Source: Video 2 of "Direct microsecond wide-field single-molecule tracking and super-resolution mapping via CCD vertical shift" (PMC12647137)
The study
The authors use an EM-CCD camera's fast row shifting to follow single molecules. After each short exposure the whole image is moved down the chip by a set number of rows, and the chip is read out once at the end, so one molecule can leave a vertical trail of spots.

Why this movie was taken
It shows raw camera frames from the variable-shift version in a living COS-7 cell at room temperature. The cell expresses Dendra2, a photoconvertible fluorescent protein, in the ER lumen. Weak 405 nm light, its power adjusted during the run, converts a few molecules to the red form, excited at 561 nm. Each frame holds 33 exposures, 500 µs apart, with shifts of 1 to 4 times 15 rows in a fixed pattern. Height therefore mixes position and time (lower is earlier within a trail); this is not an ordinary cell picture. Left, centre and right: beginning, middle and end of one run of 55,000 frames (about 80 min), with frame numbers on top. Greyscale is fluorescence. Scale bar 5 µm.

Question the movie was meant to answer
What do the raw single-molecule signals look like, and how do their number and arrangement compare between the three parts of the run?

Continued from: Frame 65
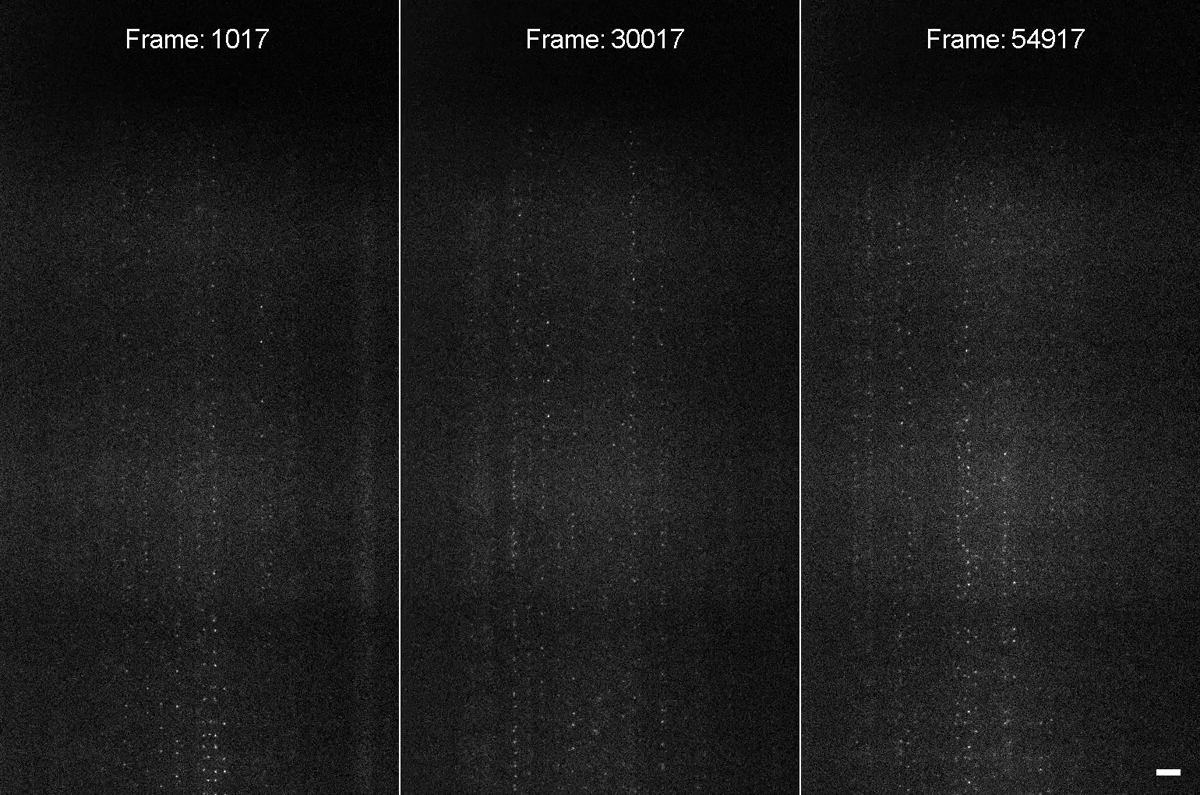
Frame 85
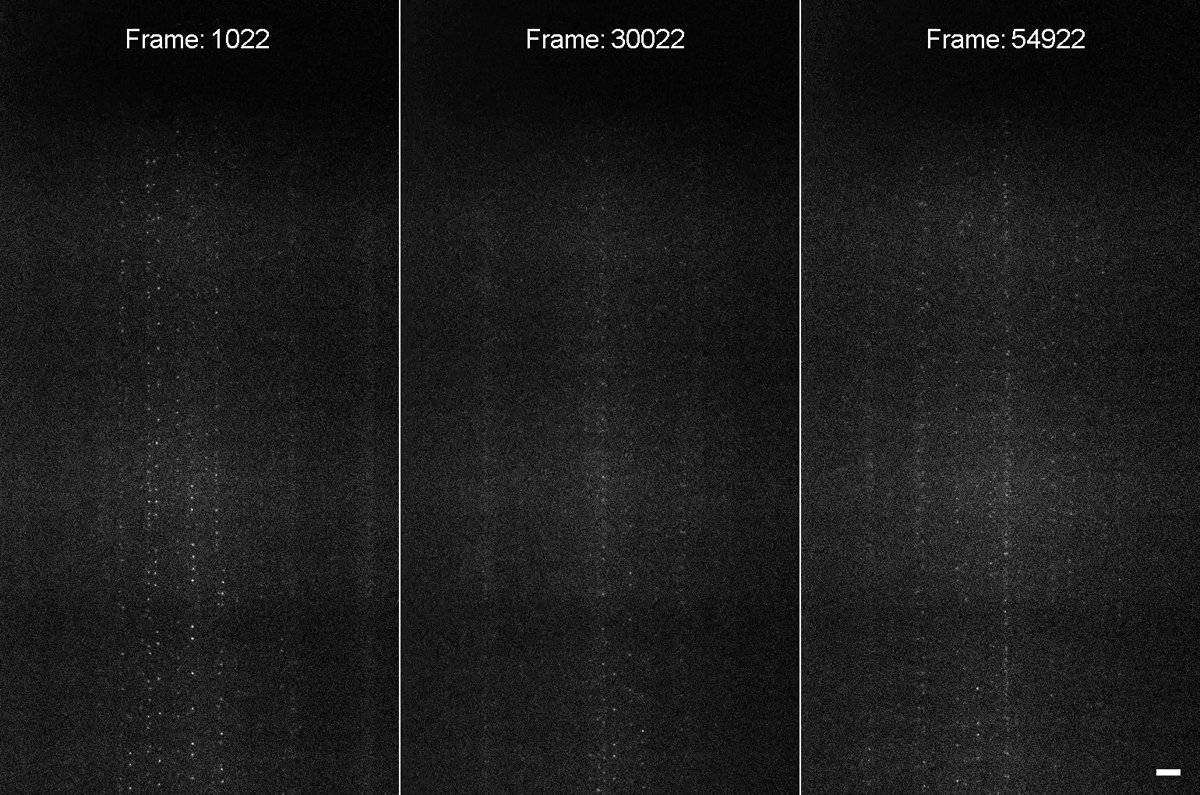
The ER's visible Dendra2 pool turns over again across about 430 ms, and the balance between periods reverses. Early in the run, trails fluctuate, become dense by the fourth frame, then remain as several bright columns toward one side of the cell. Mid-run keeps several trails, and one column, occupied at the start, recurs within about 1-2 µm in most frames; in the last frame it vanishes with most others, leaving a weak, grainy central column. Late in the run, the lumen stays densely populated until the last frame, when one narrow, nearly unbroken column dominates. Several molecules or out-of-focus emission probably overlap there, since one sharp molecule should leave separate spots.

Such single-frame losses fit random activation, bleaching and focus changes, not progressive depletion. The underlying mid-run glow has by now nearly levelled off, so little of the initial surge remains to explain its last lull. The early hazy column keeps its lateral position while varying in strength, which slightly favours out-of-focus Dendra2 over a steady autofluorescent body.

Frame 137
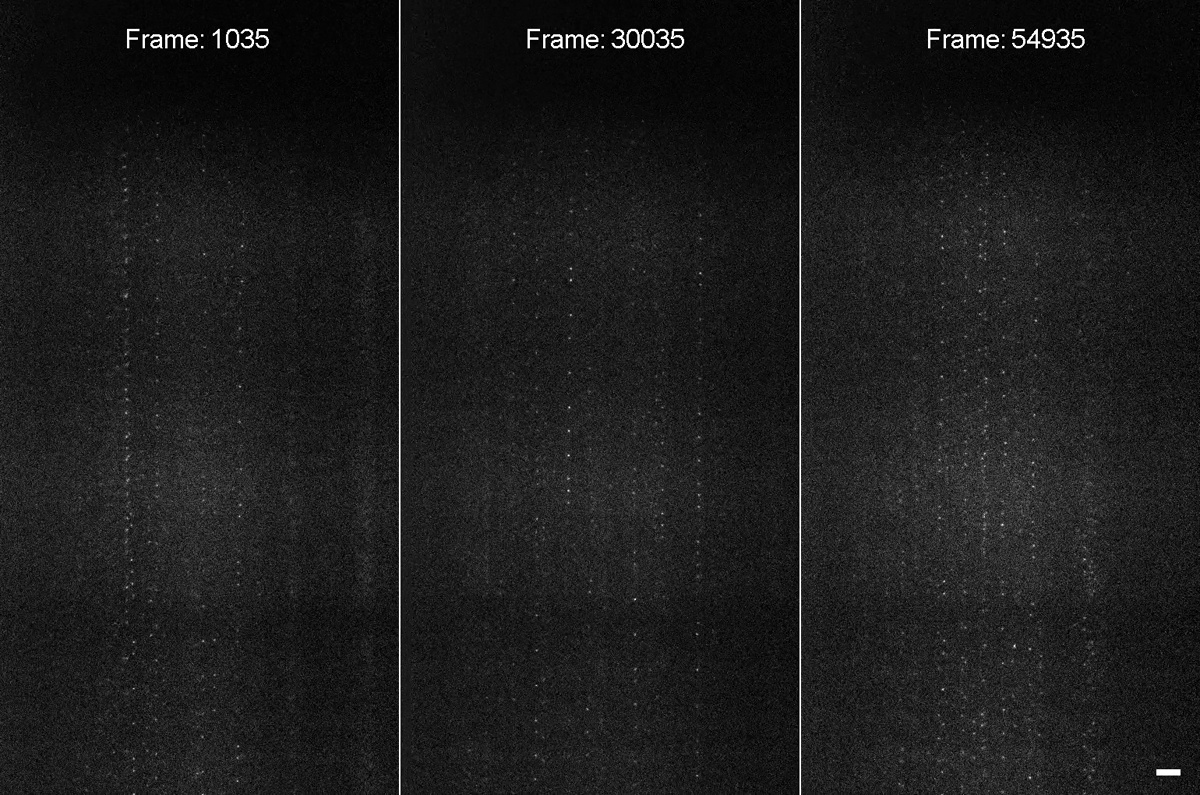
The ER's visible Dendra2 pool keeps refilling over about 1.1 s. Late in the run, conversion and entry into focus together roughly keep pace with loss: the lumen holds many trails through most of the interval, apart from a few thinner bursts, one about 430 ms in. The nearly unbroken late column resolves into sharp spots at the same lateral position within two frames, which supports overlap or out-of-focus emission.

Early in the run, the lumen is at its most crowded about midway, then the dense columns thin and one strong trail dominates; it shifts about 1-1.5 µm sideways between the start and end of its burst, probably lumenal diffusion or a handover between neighbours.

Mid-run recovers within two frames, then thins to a few separate trails. A sharp trail well to the side appears about 260 ms before the end, is lost for two frames, and returns in the last. It lies at the same lateral position as the isolated trail seen when the pool surged, with weak haze in between. One molecule would hardly stay visible there for 3 s, so this column probably marks a fixed stretch of ER visited by successive molecules.

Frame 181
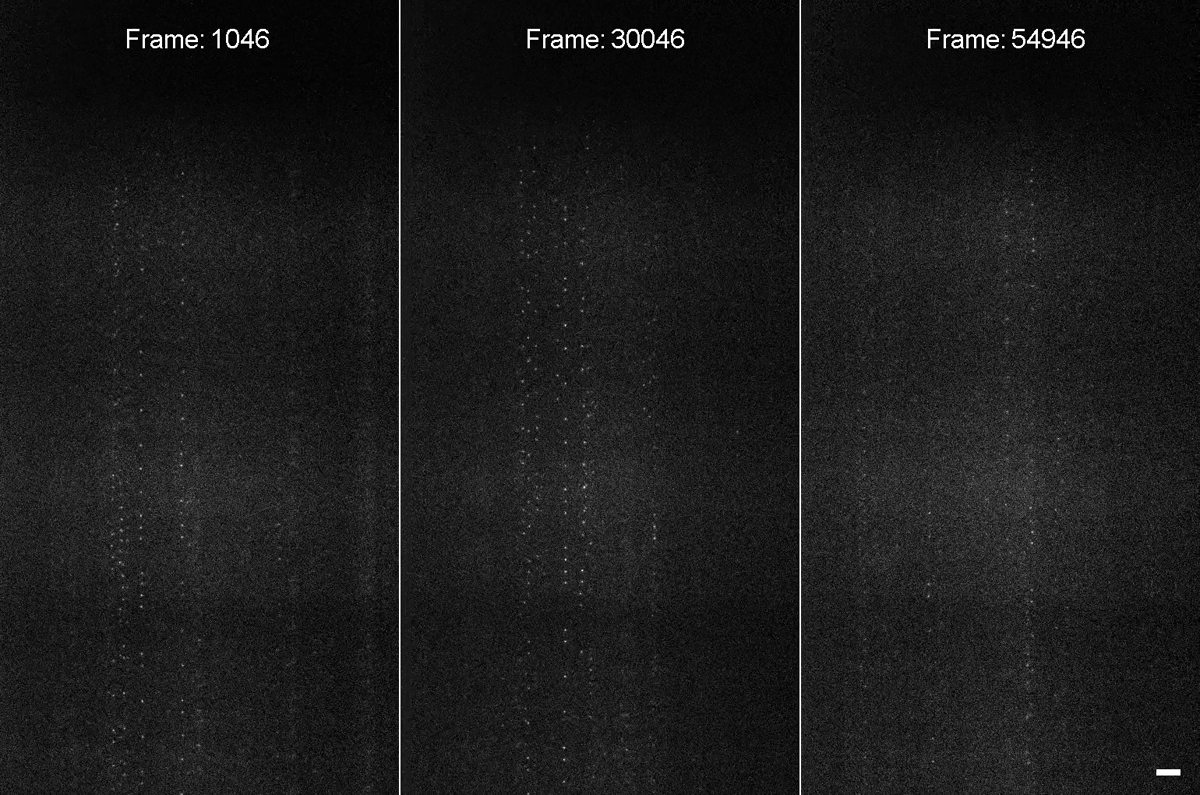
The ER's visible Dendra2 pool swings between bursts and lulls over about 960 ms. The deepest lull comes at mid-run: sharp trails thin until, about 700 ms into the interval, the lumen is almost empty of them for some three frames, then several bright neighbouring columns return within one frame. The fast return shows that convertible protein remained; too few molecules happened to be red, lit and in focus.

Late in the run, many trails give way within one frame to a few, the lumen grows crowded again about 350 ms later, then only one main trail and a few faint ones remain. Conversion and entry into focus therefore did not keep pace with loss at the end. The late diffuse glow persists as the sharp trails thin, so most of it probably comes from out-of-focus Dendra2 or autofluorescence.

The mid-run side column loses its sharp spots within one frame, but weak haze stays at that position, so the place outlasts the molecules that light it. Early in the run, trails exchange repeatedly and finish as a close group, probably several molecules in adjacent ER stretches, while the hazy side column stays put. Mid-run ends the most populated.

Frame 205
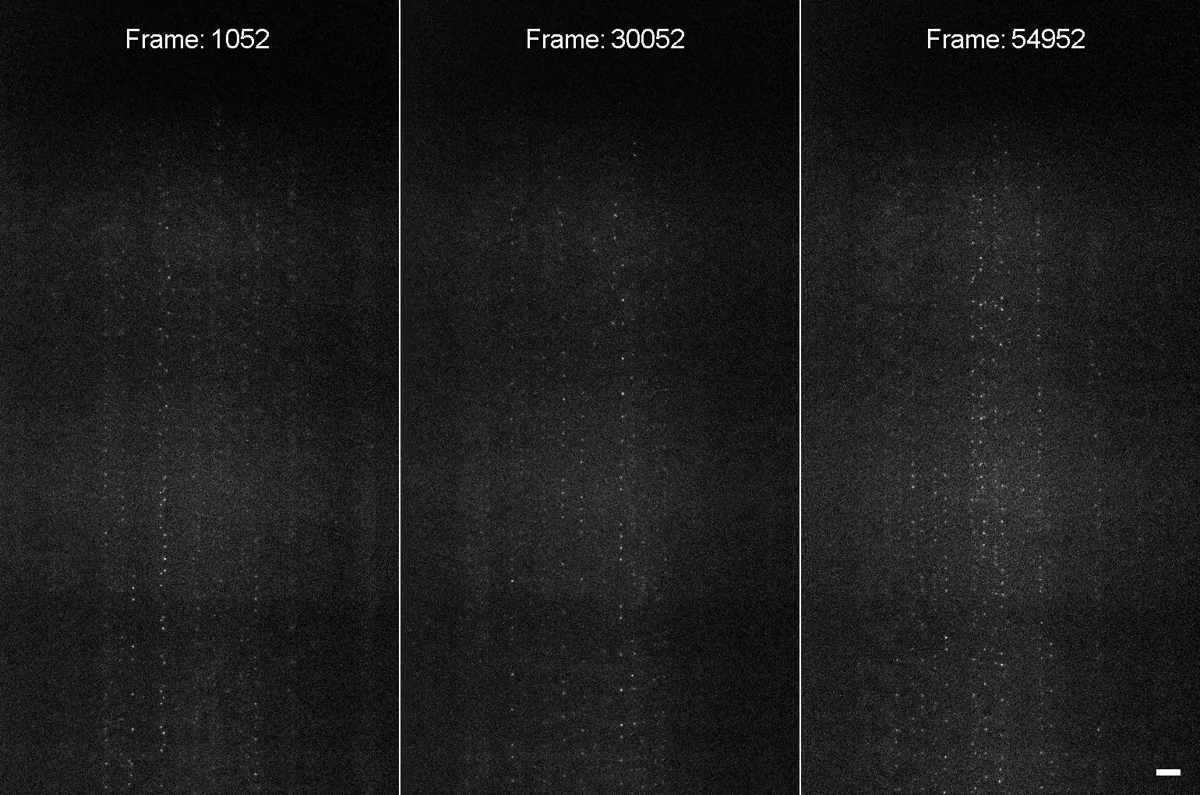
The ER's visible Dendra2 pool refills most strongly late in the run over about 520 ms, again by bursts rather than steadily. The single main late trail gives way to a bright group within two frames, and the signal then moves between columns. About 90 ms before the end, a strong central group appears roughly 10 µm from the trail that had just dominated, too far for the same proteins to have diffused, so new conversion or entry into focus is likelier. It remains as several close columns, while fainter trails spread across some 40 µm of the cell, so many well-separated molecules are emitting at once.

Mid-run loses its crowded columns within one frame, is almost dark by about 260 ms, then recovers to several separate trails; its lead was also temporary. Early in the run, one or more strong trails recur within a roughly 4 µm band while neighbours change. They could be successive molecules or one diffusing slowly; the unseen gaps prevent telling which.

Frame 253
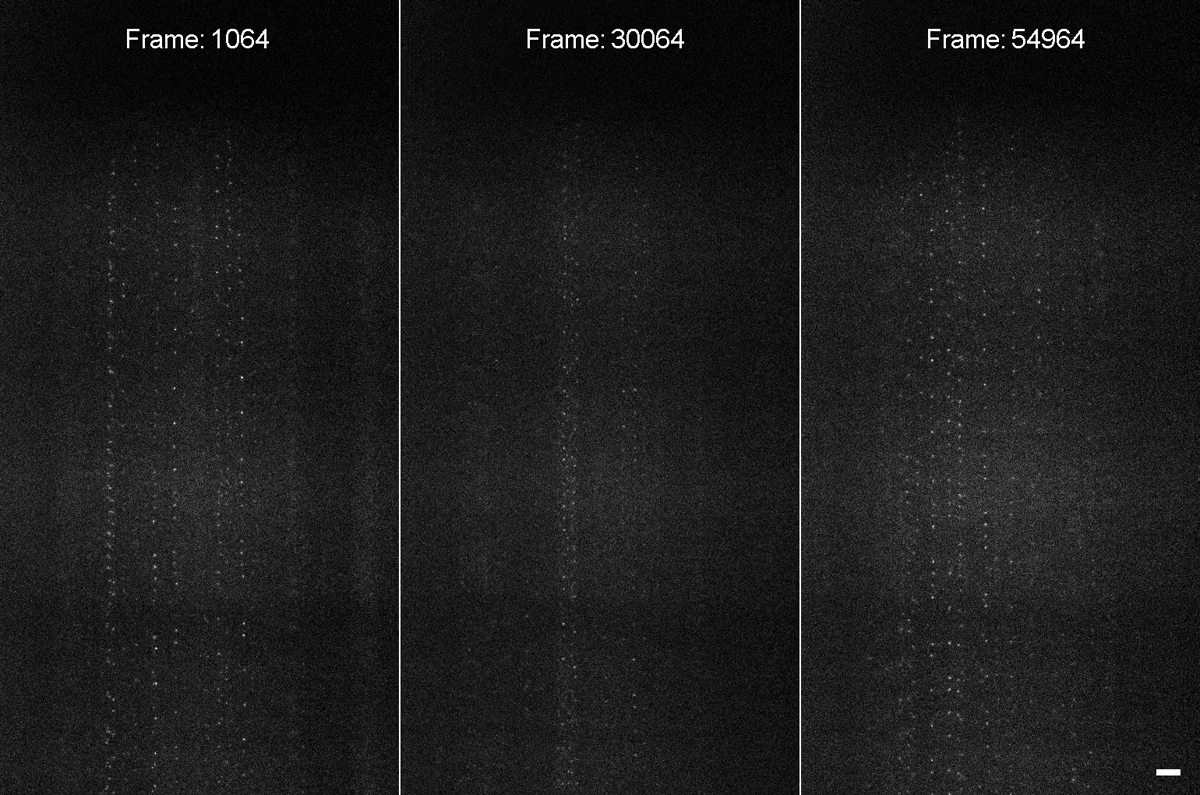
Visible Dendra2 in the ER lumen comes and goes again over about 1 s, and the early and late periods end similarly populated. Early in the run, molecules thin, form a close central group, then fall to one or two central trails. Within the last 170 ms, several trails appear across roughly 25-30 µm. The strongest newcomer lies more than 10 µm from those central trails, so it is probably a different molecule, newly converted or entering focus. The hazy side column strengthens for several frames, then weakens at the same lateral position. This variation, out of step with the sharp trails, favours a local out-of-focus Dendra2 pool over a steadily glowing body.

Mid-run briefly shows a strong side trail beside a group, then ends with two closely packed columns about 2 µm apart. Their crowded spots probably come from several molecules in nearby ER at similar lateral positions. Late in the run, the lumen goes from crowded to sparse within one frame about 350 ms in, keeping one clear central trail, then refills within a few frames. It thins again about 170 ms before the end and recovers in one frame, so these too are passing swings.

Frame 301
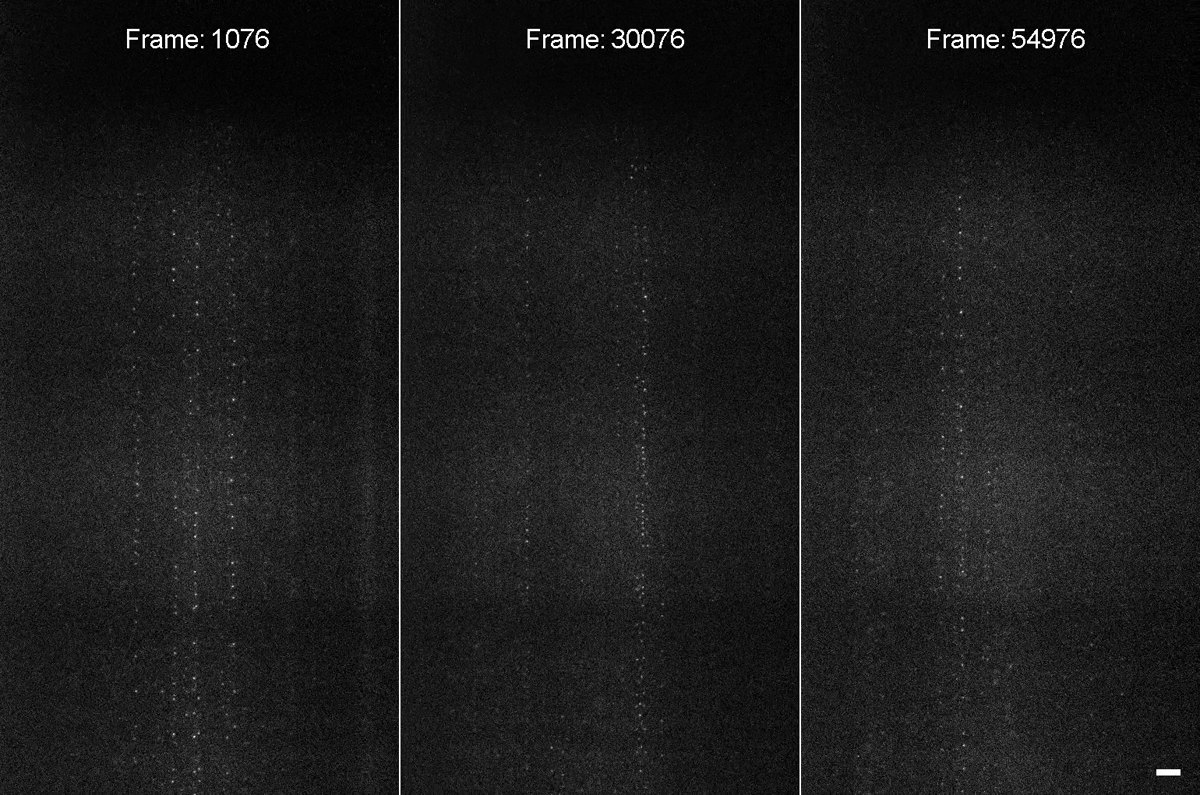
The ER's visible Dendra2 pool turns over repeatedly across about 1 s, and the late period loses most of its molecules at the end. The late lumen still shows several trails about 170 ms earlier, but finishes with one main trail and a weaker neighbour about 4 µm away, a loss fast enough for bleaching, blinking or focus loss. The main trail lies within about a micrometre of a column occupied at the start, which could reflect successive molecules as easily as persistence.

Mid-run first becomes crowded, thins by about 520 ms, then ends with a bright, close pair of columns and a weaker trail about 24 µm away. The pair lies where weaker trails recurred within a roughly 3-4 µm band, suggesting repeated occupancy or slow movement rather than one wholly new site. Early in the run, widely spread trails give way to about four across 20 µm, while the hazy side column keeps its position. Early is now more populated than late, so their match was temporary.

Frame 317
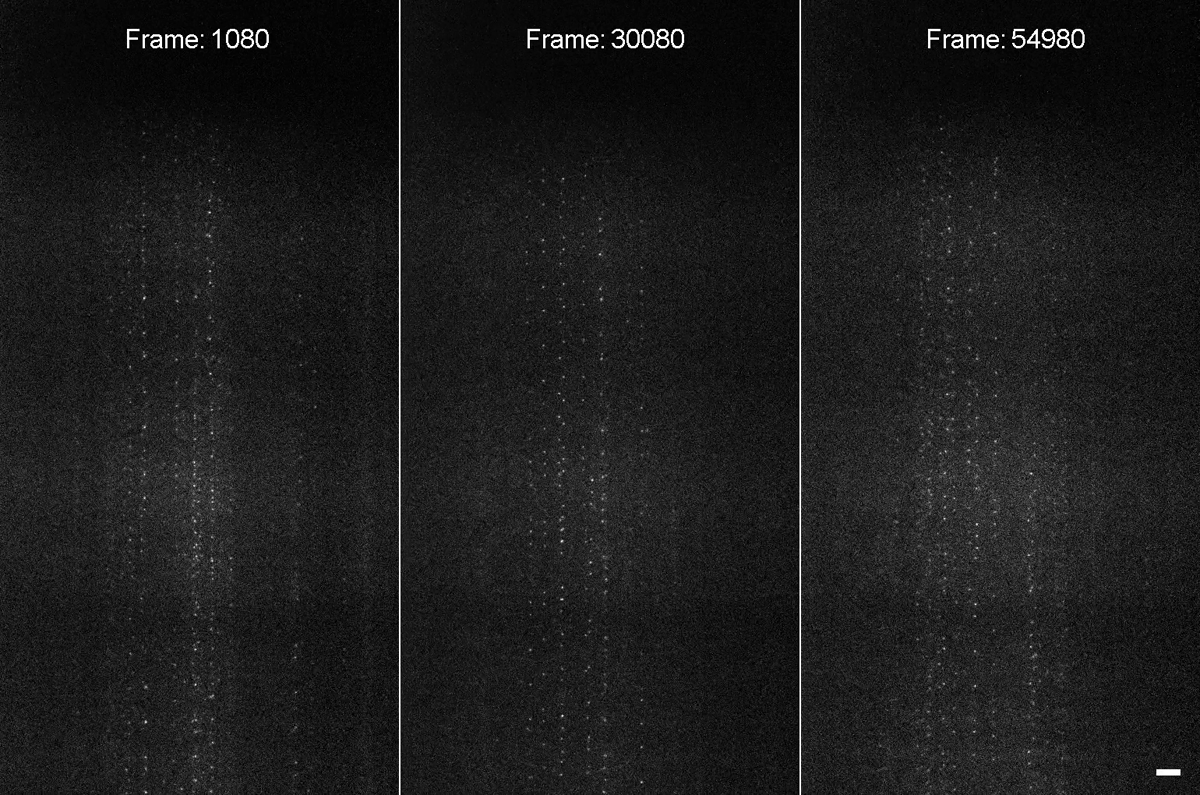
The ER's visible Dendra2 pool refills late in the run within about 350 ms, so the loss I last noted was another lull, not exhaustion. Extra trails appear within one frame, and one strong trail briefly dominates. It fades as molecules appear across the cell, ending with about five main columns over some 22 µm. A late trail recurs in every frame within a band about 3 µm wide. One lumenal protein could diffuse that far in this time, but close neighbours make a handover between molecules equally plausible.

Mid-run loses its bright close pair within one frame, thins to a few faint trails, then recovers to several separate columns, one weakly at the pair's old position. This suggests new conversion or re-entry into focus.

Early molecules also dim about midway, then form a strong central group. A faint side column sharpens into spots, probably as a molecule enters focus. All three periods end well populated, giving no evidence of depletion.

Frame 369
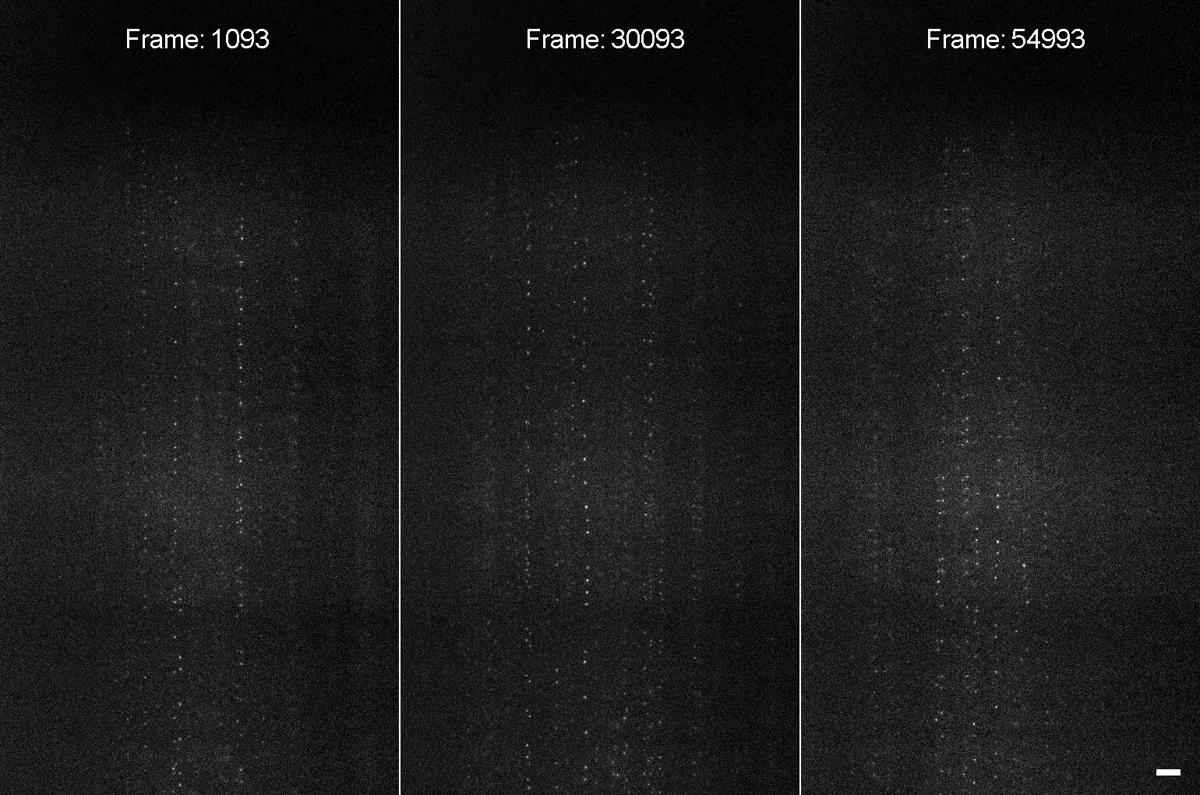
Convertible Dendra2 is still being switched on in the ER lumen with only about half a second of the roughly 80 min run left, so the cell has not exhausted it. Over about 1.1 s, the late lumen first fills with many parallel trails, loses most within about 170 ms, partly refills, then thins again. It ends with a close group of about four columns across some 15 µm, probably newly converted or refocused molecules.

Mid-run molecules thin over the first 350 ms until hardly a clear trail remains, stay sparse, flare into several trails for one frame, and are almost gone again by about 870 ms. At least three clear trails then appear across about 25 µm within 260 ms. They are too far apart to come from one protein, suggesting independent activations or entries into focus, and the repeated recovery again points to chance in a small pool.

Early in the run, the central group disperses, and two main trails about 13 µm apart dominate at the end. A weaker side trail recurs at nearly its starting lateral position, perhaps through successive molecules, while the hazy column farther out stays put.

